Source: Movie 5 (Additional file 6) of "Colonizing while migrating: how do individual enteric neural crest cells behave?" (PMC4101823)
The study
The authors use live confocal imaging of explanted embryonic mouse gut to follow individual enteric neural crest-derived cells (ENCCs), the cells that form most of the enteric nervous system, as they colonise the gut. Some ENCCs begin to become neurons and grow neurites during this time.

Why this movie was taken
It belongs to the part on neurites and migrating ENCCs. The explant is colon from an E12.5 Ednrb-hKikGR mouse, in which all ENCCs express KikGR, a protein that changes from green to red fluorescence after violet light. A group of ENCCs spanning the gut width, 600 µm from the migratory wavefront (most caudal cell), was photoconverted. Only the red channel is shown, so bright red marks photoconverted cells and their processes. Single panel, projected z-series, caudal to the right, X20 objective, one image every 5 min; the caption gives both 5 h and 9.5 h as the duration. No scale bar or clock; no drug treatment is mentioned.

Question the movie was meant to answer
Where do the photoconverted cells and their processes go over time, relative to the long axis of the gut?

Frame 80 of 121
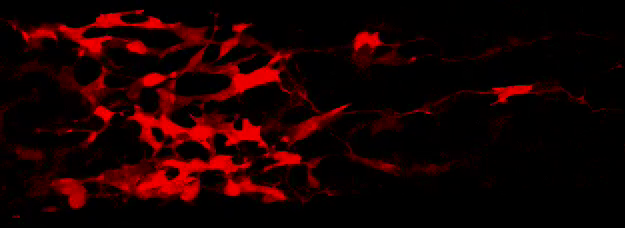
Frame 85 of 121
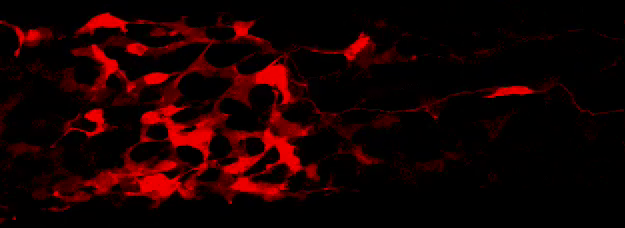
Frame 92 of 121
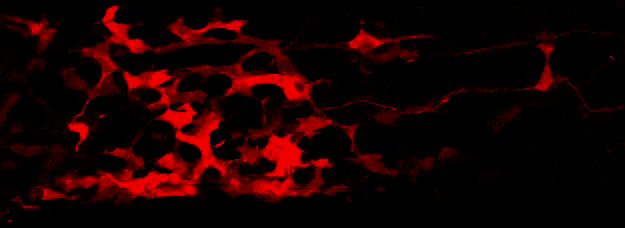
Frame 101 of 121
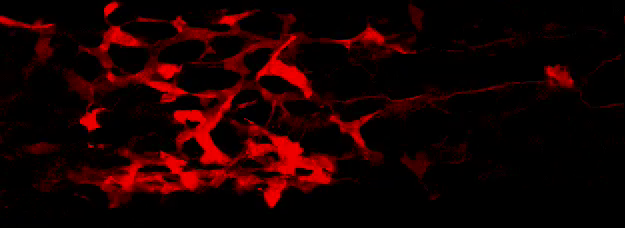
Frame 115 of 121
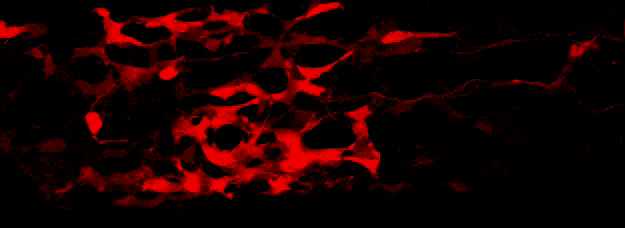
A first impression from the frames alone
An ENCC left behind by the cohort becomes stationary and bipolar, with one thin process that turns sharply to run caudally. Seen in frames: one labelled cell separates from the central mass around frames 73-76 and changes shape (C-shaped at 85-92, compact at 97). It barely travels while the cohort's bulk ends up farther caudal. From about frame 90 a thin process links it across the gut to oral strands. By frames 107-121 a second thin process leaves the opposite side of the body, bends almost at a right angle and runs caudally. The notes miss this cell. Inference: it may be an ENCC caught while becoming a neuron, with a parked, rounded body and two long-lived thin processes, one turning to the gut's long axis after a transverse start. A further guess is that the process was partly drawn out while its tip stayed attached to moving neighbours. A faint longitudinal segment is visible at frames 100-103 before the join is clear, so the cell may instead have contacted an existing neurite.

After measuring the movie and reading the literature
A straggling gut nerve-precursor with two thin processes
One labelled cell at the rear of a group of gut nerve-precursor cells lagged behind for four hours and ended with two thin processes, one bent sharply towards the tail end; the paper already shows cells becoming neurons with this shape, and one similar cell in a sister movie lost the shape within about an hour.

What cannot be settled comes first: there is no neuronal marker, z-stack or green channel, so whether this cell is becoming a neuron, and whether the bent process is all its own, are untested. Everything below concerns one cell in one movie.

The cell is real. It separates from the oral edge of the photoconverted cohort at about frames 73-76, becomes C-shaped, then compact, and ends with a thin process on each side. It lags, but is slow rather than stationary: 16 µm net in 4 h, within a 30 by 23 µm area. It meets the paper's migration criterion in 5 of 25 overlapping two-hour windows. Of six other tracks lasting over 2 h, four were similarly slow and two faster, so the lag is not distinctive.

The first process lies along a fine filament already visible at frames 84-85, before the body moved onto that line by about frame 90. That speaks against its being pulled out by neighbours. It was detected in 35 of 35 frames from 87, although the control strip fails in the last five. The second starts as a short transverse stub. A 31 µm longitudinal limb is visible at frame 100 in a strip nearly empty just before, while the join is incomplete; the bent path is then detected in 18 of 18 frames from 104. It does not lengthen steadily.

I first read this sudden appearance as too fast for neurite growth. A control weakens that: the known caudal neurite advanced at a mean 41 µm/h, close to the published 39, yet its detected tip jumped at least 31 µm in 4 of 47 steps. Nor does the corner clearly follow the body. Growth, flicker of a dim process, and contact with an existing strand all remain open.

One rearmost cell in Movie 3 forms a similar transverse process bending caudally, then withdraws it and becomes multipolar within about an hour. One example shows that the shape need not last; it does not show how often. The other four movies were seen only as stills.

The source paper already shows this kind of event. Fig 6E and 6G show neurites that run circumferentially and then caudally, and the text reports three of four cells first projecting rostrally or circumferentially. Fig 3 shows varied, non-caudal movement. This particular cell is not mentioned in the passages read, and Fig 6A predates it. A slow ENCC tethered to strands (about 50%) and early neuritogenesis (about 45%) are nearly even. What is left as new is a single undescribed example.

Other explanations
1) ENCC beginning neuritogenesis (about 45%). For: two long-lasting thin processes with a transverse-then-caudal course, as in Fig 6E and 6G; in the paper 3 of 4 cells making neurites first projected rostrally or circumferentially. Against: no sustained elongation of the limb, and one reversible look-alike; but Fig 6G also shows branches being lost, so neither excludes it.

2) Longitudinal limb belongs to another cell or an existing neurite, met by a transverse stub (about 35%; compatible with either identity). For: limb visible before the join filled; corner position follows the body only loosely (x r = 0.47, y r = -0.28, n = 18 frames), so joint movement is not shown. Against: strip nearly empty at frames 95-99. A neighbour's oral tail withdrew at about frames 98-100 but lay about 13 px away.

3) Process drawn out by moving neighbours (about 10%). For process 1, the earlier filament and the body's own movement speak against it. For process 2, untested: no attachment was seen.

4) Imaging artefact (under 3%): present in dozens of frames, far above local background.

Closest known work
PMC4101823 (opened, source, nearest): same circumferential-then-caudal neurite geometry, lagging cells, slower neurons. Left as new: only this one undescribed rear cell, and the sequence in which its body moves onto a filament seen earlier.
PMC4370736 (opened): states that many early enteric neurons extend caudally projecting neurites alongside migrating ENCCs; no single-cell event like this in the passages read.
PMC6757928 (Young 2002; tried, not in the open collection): likely relevant, known only by its title.
PMC11695422, PMC12876838 (search abstracts only): stretch and contractility in ENS cells; not this event.

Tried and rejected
'Too fast for growth': withdrawn as strong evidence, because the known neurite's detected tip jumped at least 31 µm in 4 of 47 steps. 'Stub and limb move together with the body': withdrawn (r = 0.47 and -0.28). 'Stationary': narrowed to slow (5 of 25 windows reach the migration criterion). Jitter, repeats or compression: rejected. Kymograph of the limb: too coarse, contaminated at x>115. Match to Fig 6G: not established. Seven literature searches gave no closer case.

